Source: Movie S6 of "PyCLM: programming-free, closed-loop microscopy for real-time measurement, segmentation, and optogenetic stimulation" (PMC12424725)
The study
The authors built software that images cells, segments them and updates patterned light stimuli in real time, and tested it on cultured human epithelial cells.

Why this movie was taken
It tests feedback control of single-cell fluorescence. MCF10A cells express nuclear TagRFP (called TagRFP-H2B in the text, TagRFP-NLS in the legend) at variable levels. TagRFP is photochromic: its red fluorescence changes after blue light exposure. Cells were imaged every 30 s with a 20X objective and nuclei segmented with Cellpose. A "bang-bang" controller gives 450 nm light to each nucleus whose intensity is below one common set point. Left: nuclear fluorescence in greyscale; the legend says infrared Hoechst dye, but the text indicates TagRFP. Right: same image with the regions illuminated at that time overlaid in cyan. Clock is hh:mm after stimulation, 00:00 to 00:49. Scale bar 100 µm.

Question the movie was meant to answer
How do nuclear intensity, its variation between cells, and the set of illuminated nuclei behave over time under feedback control?

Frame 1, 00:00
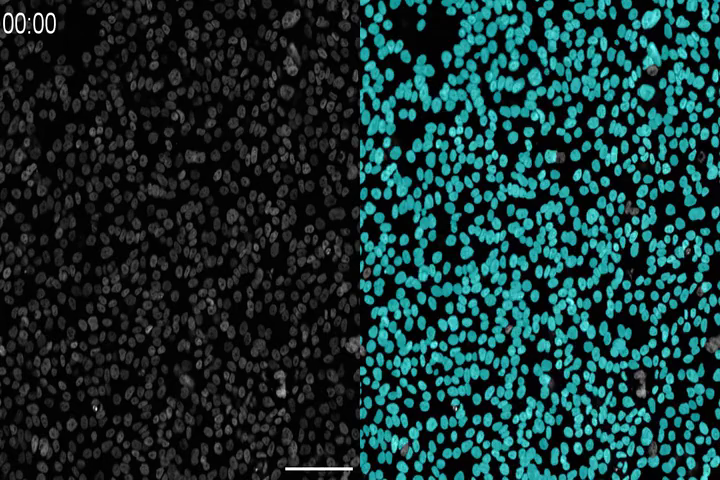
This is a near-confluent sheet of MCF10A mammary epithelial cells, each carrying TagRFP in its nucleus. A nucleus's brightness depends on two things: how much TagRFP the cell has made, which changes slowly over hours, and what fraction of those molecules is in the bright state, which light can shift quickly. In photochromic fluorescent proteins generally, such switching involves reversible changes in chromophore shape and protonation, so no new protein is needed. Because the controller gives 450 nm light to nuclei below the set point, blue light must be expected to raise red fluorescence here, with recovery toward the dimmer state once it stops. The experiment asks whether dosing each nucleus separately can bring cells with unequal TagRFP content to a common brightness.

At time zero the population is in its low-fluorescence state. Nuclei are dim and uneven, consistent with variable expression, and nearly all are selected for light, so almost every cell reads below the set point. The few unlit objects are mostly brighter and irregular or clumped; they are probably dying cells or debris that exceed the set point or were not segmented as nuclei. No response can be judged yet, and this frame alone cannot separate protein amount from chromophore state.

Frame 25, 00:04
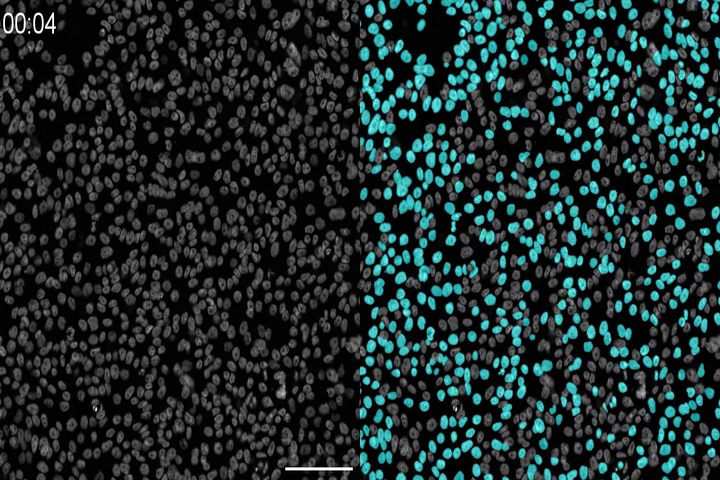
TagRFP is shifting toward its brighter state across the sheet, and the cells are reaching the set point at different times. Within four minutes mean nuclear brightness rises by about half while nuclei keep their positions and shapes. That is too fast for new TagRFP, which takes far longer to be made and mature, so light-driven chromophore switching is the likely cause. Released nuclei support this: dosed nuclei gain several percent at each update, whereas those already unlit barely change. A blue-light response of this kind favours TagRFP over Hoechst as the signal.

About a tenth of nuclei leave the illuminated set in the first minute, a quarter by two, and nearly half are unlit by four. Cells leave almost in order of starting brightness, so cells with more TagRFP probably need a smaller bright fraction to cross the threshold, while low expressers keep receiving light. The spread between nuclei falls from about 20% to 12% of the mean. In the companion movie of the same field, uniform blue light brightens every nucleus and leaves the spread near 18%, so the evening-out comes from stopping bright cells early. Illuminated nuclei remain commoner around the upper gap in the sheet, perhaps through lower expression or uneven light delivery.

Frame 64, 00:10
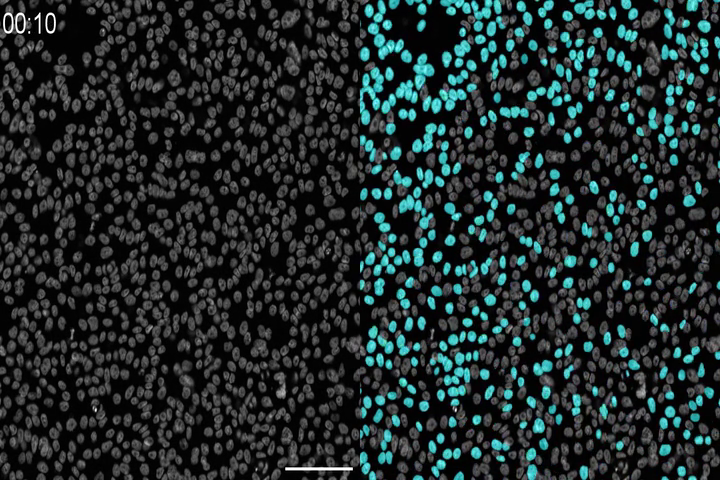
The sheet has moved from its initial rise into maintenance: nuclear brightness now stays nearly level while individual cells move in and out of the illuminated set. Many nuclei that had gone unlit are selected again within minutes, so their signal has slipped back below the set point. This fits a reversible TagRFP switch. In the companion movie of the same field, nuclei lose about half their signal over ten minutes without blue light, though whether darkness or the imaging light resets them is not known.

The demand for light does not fall steadily. Nearly half the nuclei are lit until 00:06, most are at 00:07, sparing mainly the lower right, and by 00:08 selection is sparse at the upper left and denser at the lower right. The cells did not coordinate this reversal. Between two updates at 00:07 the upper-left reading jumps by about 6%, while unlit and dosed nuclei alike take part in a region-wide tilt: even undosed upper-left nuclei rise slightly, and undosed lower-right nuclei fall by 4-5%, much more than they lose through fading. A small focus shift, with image sharpness changing at the same update, is the likelier cause. By 00:10 a little over a third are lit, again mostly at the upper left. That temporary reversal weakens my earlier suggestion of regionally low expression.

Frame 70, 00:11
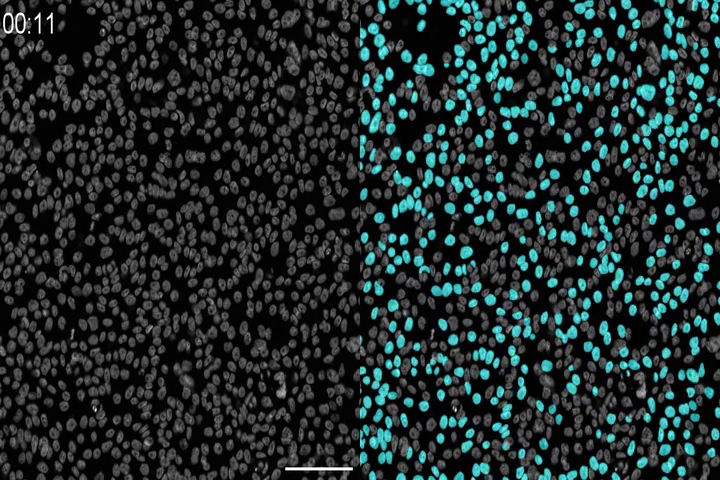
Individual cells keep exchanging roles in the illuminated set, while TagRFP brightness across the sheet stays nearly flat. Within about a minute the lit fraction rises from about 40% to 46%. Many nuclei in the middle and right of the sheet join, while others, including some near the upper gap, drop out. The demand for light is therefore less concentrated at the upper left, again arguing against a fixed regional difference in expression.

Many nuclei probably sit so close to the set point that a small loss of bright-state TagRFP, or measurement noise, flips the decision. Not all cells alternate. About one tracked nucleus in seven has been dosed at every update since the start. These began roughly 30% dimmer than the rest and still read lower now, so they probably contain less TagRFP and need almost continuous light. Blue light can only push nuclei upward here, so those above the set point must relax unaided, leaving some residual spread.

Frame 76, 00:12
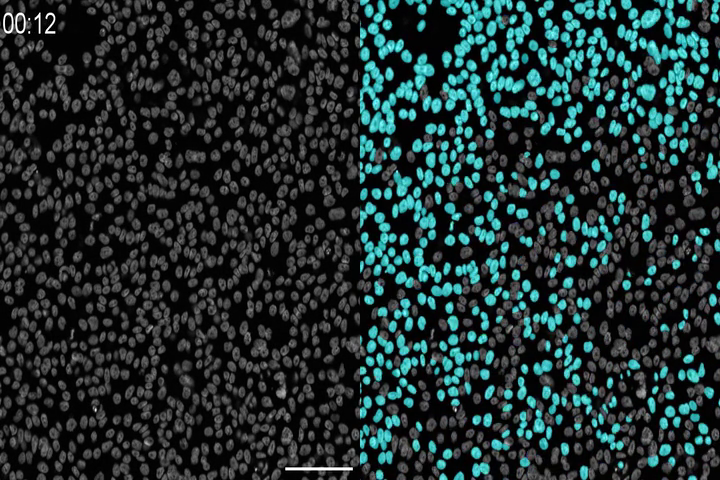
TagRFP itself changes little in this minute, but a shared dip in the reading sends blue light to most of the upper sheet. Demand first shifts toward the lower right while many nuclei near the top go unlit. Half a minute later nearly all nuclei along the top and much of the left are selected, and most in the middle right are not. A large nucleus near the top goes lit, unlit, lit, while another in the middle right does the reverse.

Dose history is not the cause. At 00:12 the upper-left reading falls by about 5% in dosed and undosed nuclei alike, while the lower right rises, and the image becomes slightly less sharp at the same update. One 30-second dose changes a nucleus by only about 1%, so neither refilling nor fading of the bright state can move the reading this far. A slight focus shift probably lowered the signal at the top and raised it at the lower right, and the controller answered one update later. The cells are therefore being driven together by the measurement, not by signalling or by a synchronized TagRFP cycle.

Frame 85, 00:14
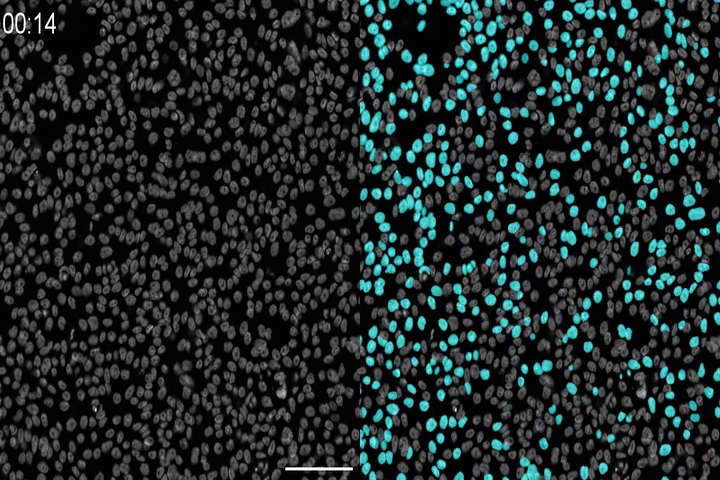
TagRFP across the upper sheet is climbing back to the set point, and the shared cycle is breaking up into individual ones. The broad block of dosed cells along the top persists into 00:13. Many of them then drop out within about half a minute, and more follow by 00:14, including the large nucleus near the top. Because exits are staggered among neighbours, each cell probably needs a different amount of light to refill its bright-state pool, although recovery of a small focus or illumination shift could add to this.

On the right, previously unlit cells rejoin singly and in small groups, including a large nucleus in the middle right, as expected if their bright state has been fading without blue light. Overall demand falls from over half the nuclei to roughly a third, while TagRFP brightness stays visibly flat, so the swings in selection probably reflect small changes around the threshold. The left side remains more densely dosed, so the regional bias has weakened but not vanished.

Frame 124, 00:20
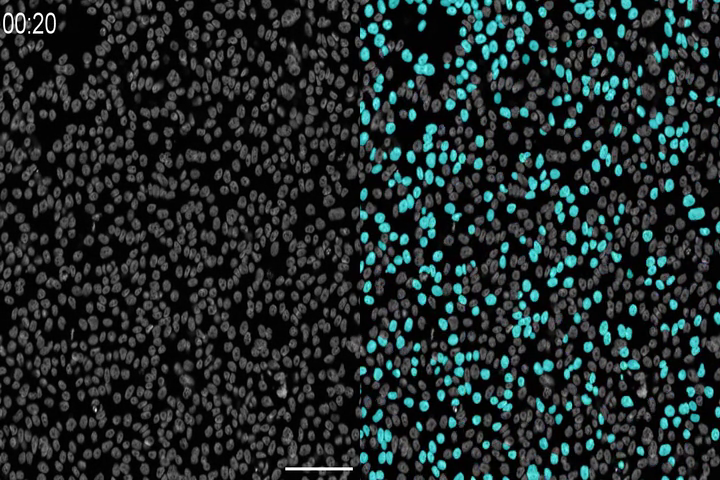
TagRFP stays near its set point, with nuclear brightness almost unchanged across the sheet, but the cells fall back into shared swings of light demand. Selection rises to nearly half the nuclei at 00:15. It then drains from the upper left until, at 00:17, few cells there are dosed while the right and lower right are heavily lit. Within a minute this reverses: the top and left are selected and the middle right largely spared. Demand peaks late in 00:18 at well over half, then falls to roughly a third, scattered widely, by 00:20. My earlier view that the shared cycle was giving way to individual ones was therefore premature.

Two opposite shifts in the reading bracket this swing. At 00:16 the upper left brightens and the lower right dims, including dosed nuclei there; at 00:17 the upper left dims and the lower right brightens. Sharpness rises and then falls with them, so a slight focus change is the likeliest driver. Between the two steps undosed upper-left nuclei lose 1-2% per update, consistent with bright-state TagRFP fading.

A tight nuclear cluster in the upper middle is dosed only briefly at 00:16 and stays unlit when demand peaks; it may contain more TagRFP, although overlap could also raise its reading.

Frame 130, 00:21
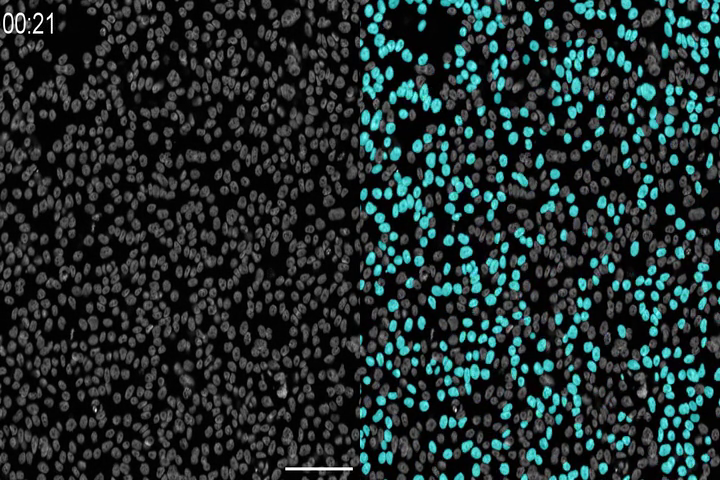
Cells hand off light demand in two quick steps while TagRFP brightness stays visibly flat. Demand first rises from about a third of nuclei to nearly half, recruiting many in the middle and upper right, while a number of dosed cells on the left drop out. At the next change, many of those left-hand cells are selected again and much of the middle-right group goes unlit.

This alternation fits individual push-and-relax cycles. A dose probably refills the bright-state pool a little, and TagRFP then slips back, but each update moves a nucleus by only about 1% or less, so a cell usually needs more than one update to cross the threshold and return. The illuminated set also appears to follow the reading by about one update, and such a delay makes an on-off controller overshoot. Neighbours with similar dose histories could stay in step without signalling to each other.

The left side and lower right are now heavily dosed together, with the middle right spared between them, and no region-wide step in the reading precedes the change, so a simple focus tilt explains this swing less well than the last. The tight cluster in the upper middle remains unlit, consistent with higher TagRFP content or overlapping nuclei.

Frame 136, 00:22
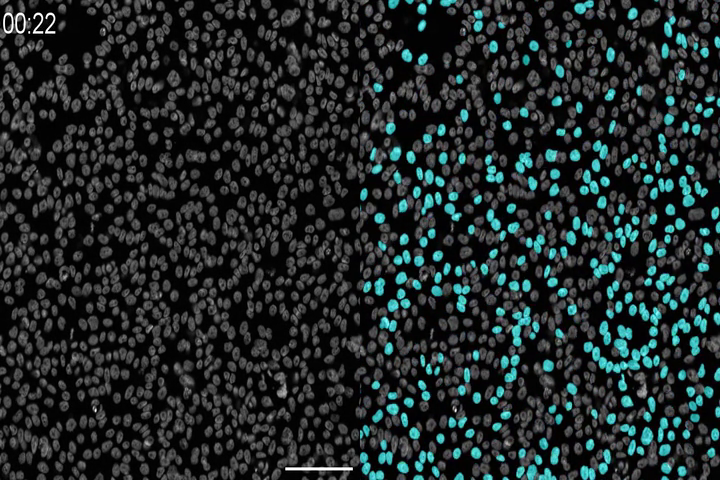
Cells in the upper sheet are now above the set point and unlit while cells lower down and to the right take over the demand. In the first step selection falls from nearly half the nuclei to about a third, as many heavily dosed cells at the top and left drop out, including a large nucleus at the upper right. In the next step the top empties further and cells in the middle right, spared a minute earlier, are selected in numbers.

Recent dosing contributes, because dosed upper-left nuclei gain more than undosed ones at 00:22. Yet undosed nuclei there brighten too, and in the lower right even dosed nuclei dim, which neither light-driven refilling nor ordinary fading explains. The image also sharpens at that update, so a focus shift probably lifted the top and lowered the rest, making a tilt contribution plausible again.

Lower right, nuclei around a gap next to a small clump are selected together as their own reading dips, which local focus explains better than cell signalling. In the tight upper-middle cluster one nucleus and then its neighbour is briefly dosed, so these cells do slip below the set point at times. Overall brightness is visibly flat, so control holds despite the turnover.

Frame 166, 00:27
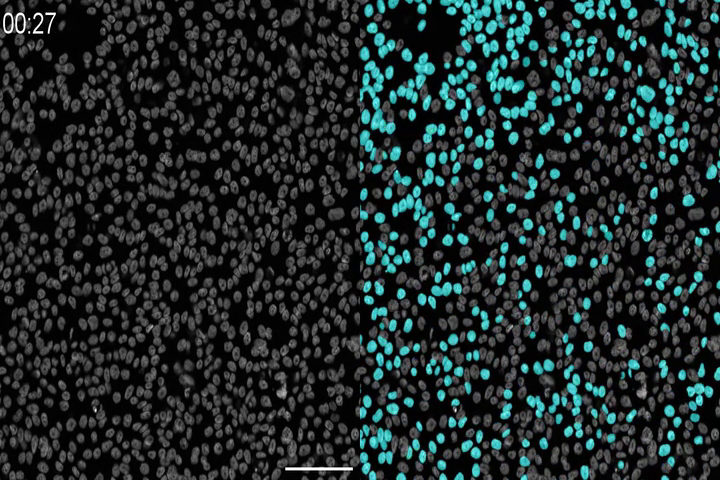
TagRFP stays near its set point, with nuclear brightness visibly flat, while light demand makes another full swing across the sheet. At 00:23 the cells coasting at the top are still mostly unlit and demand sits lower and to the right. Upper undosed nuclei lose roughly 1-2% per update, probably as bright-state TagRFP fades, and by 00:24 the top and left are recruited. About half the nuclei are dosed early in 00:25. Demand then eases, turns toward the lower right at 00:26, and returns to the top and left by 00:27, sparing much of the middle right.

That last return is too abrupt for fading. The upper-left reading drops by about 4% in dosed and undosed nuclei alike, dosed lower-right nuclei rise, and the image softens at the same update, so a focus shift probably contributes.

Nuclei around the gap near the lower-right clump, almost all dosed at 00:22, are mostly released by 00:24 and then mostly recruited again early in 00:25, so their deficit was temporary. Because demand falls again after its peak while median brightness holds, these frames show no sign of progressive TagRFP loss by bleaching. The tight upper-middle cluster remains mostly unlit.

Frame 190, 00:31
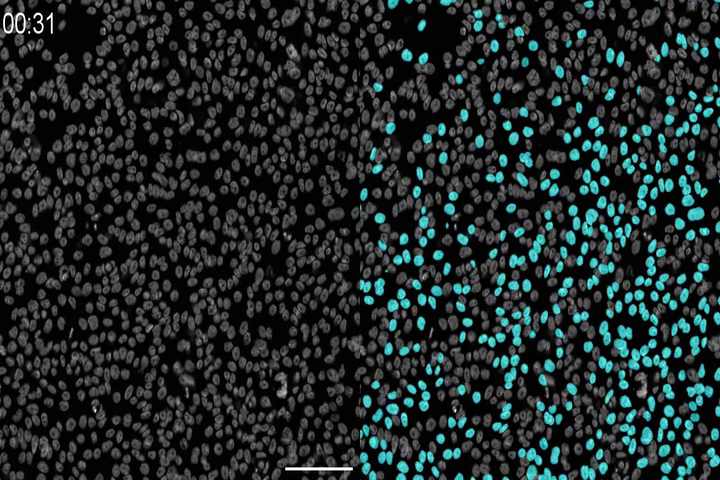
TagRFP remains near its set point while the cells pass through another broad surge of light demand and release from it. By 00:28 well over half the nuclei are dosed, including nearly all along the top and left, as expected after the dip in their reading just before. That block thins in the next view, then breaks up cell by cell through 00:29 as the upper cells climb back, leaving roughly a third lit and scattered early in 00:30. After a brief rebound, the upper left empties by 00:31 and dosing is dense on the right and lower right.

A large nucleus near the top is dosed at two successive updates in 00:28 and then unlit at every update through 00:31, so it stays above threshold for about three minutes, longer than many of its neighbours. Decay timing alone cannot explain the regional reversal at 00:31: lower-right nuclei dim even while dosed, and the image sharpens again, so a small focus shift probably adds to it. The tight upper-middle cluster stays unlit at the peak, and each of its members takes only a brief dose later, consistent with higher TagRFP or nuclear overlap.

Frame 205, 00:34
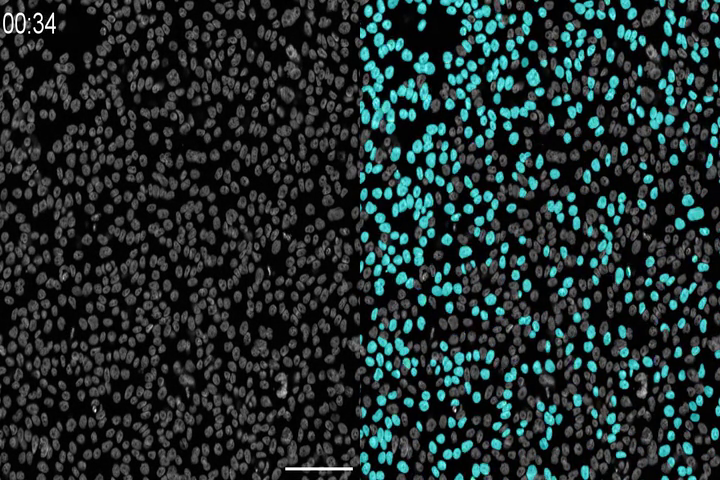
TagRFP-bright cells that were coasting in the upper left lose their margin and rejoin the illuminated set, while cells on the right, dosed heavily at 00:31, are released. The handover is staggered. The lower right still carries most of the demand early in 00:32, then thins as nuclei around the upper gap are picked up. Over the next two minutes recruitment spreads through the left and top, until nearly half the sheet is dosed at 00:34.

This gradual, neighbour-by-neighbour return fits bright-state TagRFP fading from slightly different starting levels: through 00:32 and into 00:33 undosed upper-left nuclei lose about 1% at each update with no abrupt region-wide step, though slow drift in focus or illumination could still bias the region.

The large nucleus near the top, last dosed at 00:28, stays unlit until 00:34, so it coasts for more than five minutes. The tight upper-middle cluster remains unlit, and nuclear brightness stays visibly flat.

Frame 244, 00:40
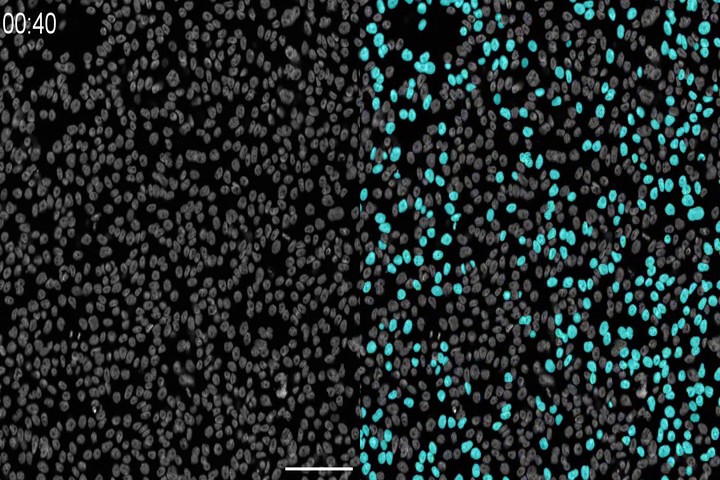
TagRFP is still held near its set point, but the cells' shared swings in light demand are not damping after 40 minutes. The upper cells stay heavily dosed at 00:35, then many drop out by 00:36 as demand moves lower. Demand spreads to about half the nuclei at 00:37, falls to about a third at 00:38, jumps back above half at 00:39, and eases through 00:40 to about a third, concentrated on the right and lower right.

The jump is hard to explain by fading alone. At 00:38 dosed and undosed upper-left nuclei dim together by about 2%, so a small shared dip in the reading, probably from focus, tipped many near-threshold cells at once. The release that follows is only partly refilling by the shared dose, because undosed upper-left nuclei brighten as well. This limits the gradual-fading account I favoured at 00:34.

The tight upper-middle cluster is mostly unlit, although one of its nuclei is dosed briefly at 00:39, so any excess of TagRFP there is modest. Nuclear brightness looks flat, and demand still falls after each peak, so there is no sign that bleaching is outpacing control.

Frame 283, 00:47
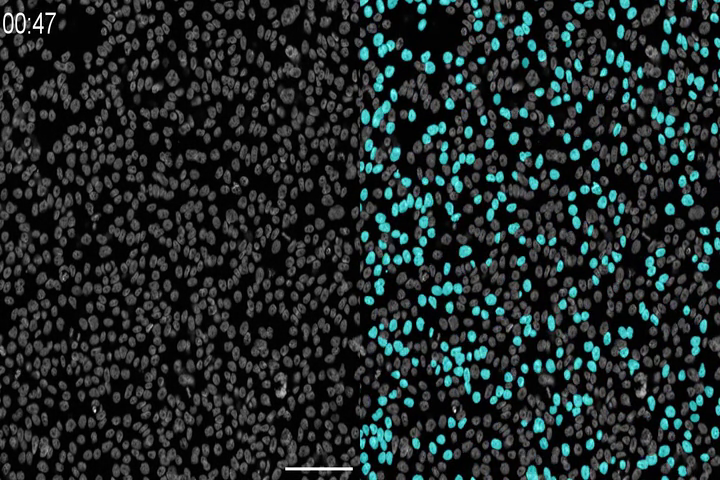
TagRFP remains near its set point while the cells go through another round of shared light demand. At 00:41 the upper left coasts with only a fifth to a third of its cells dosed, and selection becomes dense on the right, including nuclei ringing a gap near the lower-right clump. By 00:42 much of that ring is released and the top begins to be recruited. Demand stays near a third to two fifths through 00:43, shifts toward the top and left by 00:44, broadens again at 00:45, swings to the lower right at 00:46, and eases to roughly a third by 00:47.

The round opens with a shift in the reading: at 00:41 undosed upper-left nuclei brighten while dosed lower-right nuclei dim, and the image sharpens, so a focus change probably set the sides apart. Over the next minutes dosed cells rise and undosed cells fall by about 1% per update, as expected from bright-state refilling and fading.

A large middle-right nucleus enters and leaves the illuminated set every two to three minutes, unlike the long-coasting cell near the top, so cells probably differ in how long they hold their margin. A packed row near mid-sheet stays mostly unlit, perhaps through higher TagRFP or nuclear overlap. Brightness looks flat, so bleaching is not visibly outpacing control.

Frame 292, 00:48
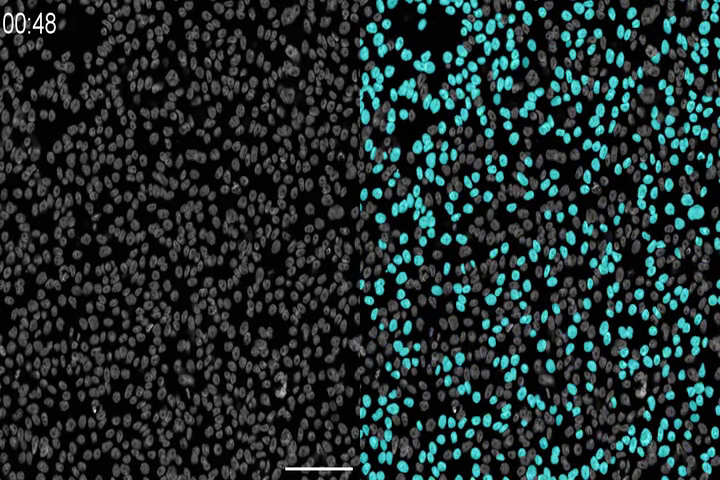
TagRFP is still held near its set point, and light demand makes another quick swing just before the movie ends. Many top and left cells first go unlit while dosing thickens at the lower right. At the next change the top and left are recruited and the middle right thins. By 00:48 demand has spread to about half the sheet, including the right edge, with a mostly spared band across the middle.

Two large nuclei respond differently. The one near the top is dosed once and released at the next update, so a single pulse probably carried its bright-state pool past threshold. The middle-right one joins early and stays selected for three updates, through 00:48. That matches its longer earlier rounds, so it probably starts each round further below the set point or refills more slowly.

Undosed upper-left nuclei are losing up to about 1% per update here, and no step in the reading as large as the earlier ones precedes this recruitment, so fading of many near-threshold cells, with at most a small focus drift, can account for it. The tight upper-middle cluster stays unlit. Brightness looks flat, so the swings in demand remain small around the threshold and show no damping.

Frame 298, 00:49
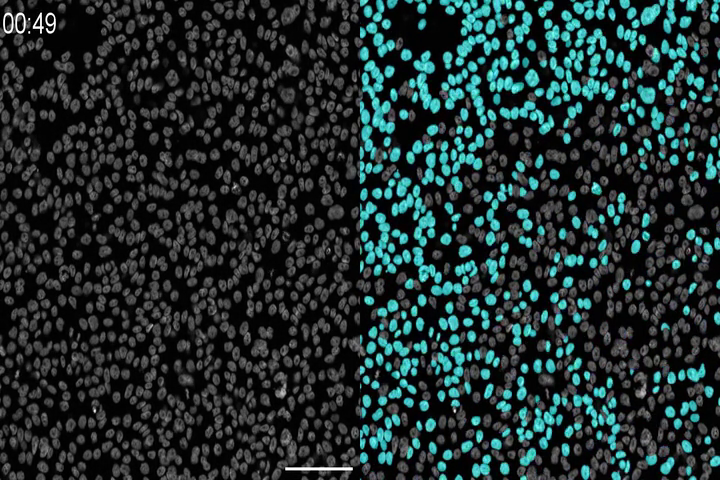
TagRFP is still near its set point as the movie ends, and the cells make one more release and recruitment. Demand first drops from about half the nuclei to roughly a third, with most of the release in the middle and right of the sheet. It then climbs back above half as nearly all upper-left nuclei are selected while the middle right stays largely spared. The recruitment follows another dip in the reading: at 00:49 dosed and undosed upper-left nuclei dim together by about 3%, dosed lower-right nuclei brighten, and the image softens, which again points to a focus shift, not to the cells' own cycle.

The large middle-right nucleus is released at the first update, ending its three-update round. The one near the top is selected again after only about a minute unlit, so its coasting time varies too.

Nuclei are much more even than at the start, their spread having fallen from about 20% to 8% of the mean. Feedback therefore holds most of the population near one level without settling into constant dosing, as expected from an on-off controller acting on a reversible fluorophore. It does not reach every cell: about one tracked nucleus in twenty has been dosed at every update and still reads some 12% below the rest. These nuclei were the dimmest at the start, so they probably hold too little TagRFP to reach the set point even under continuous light.

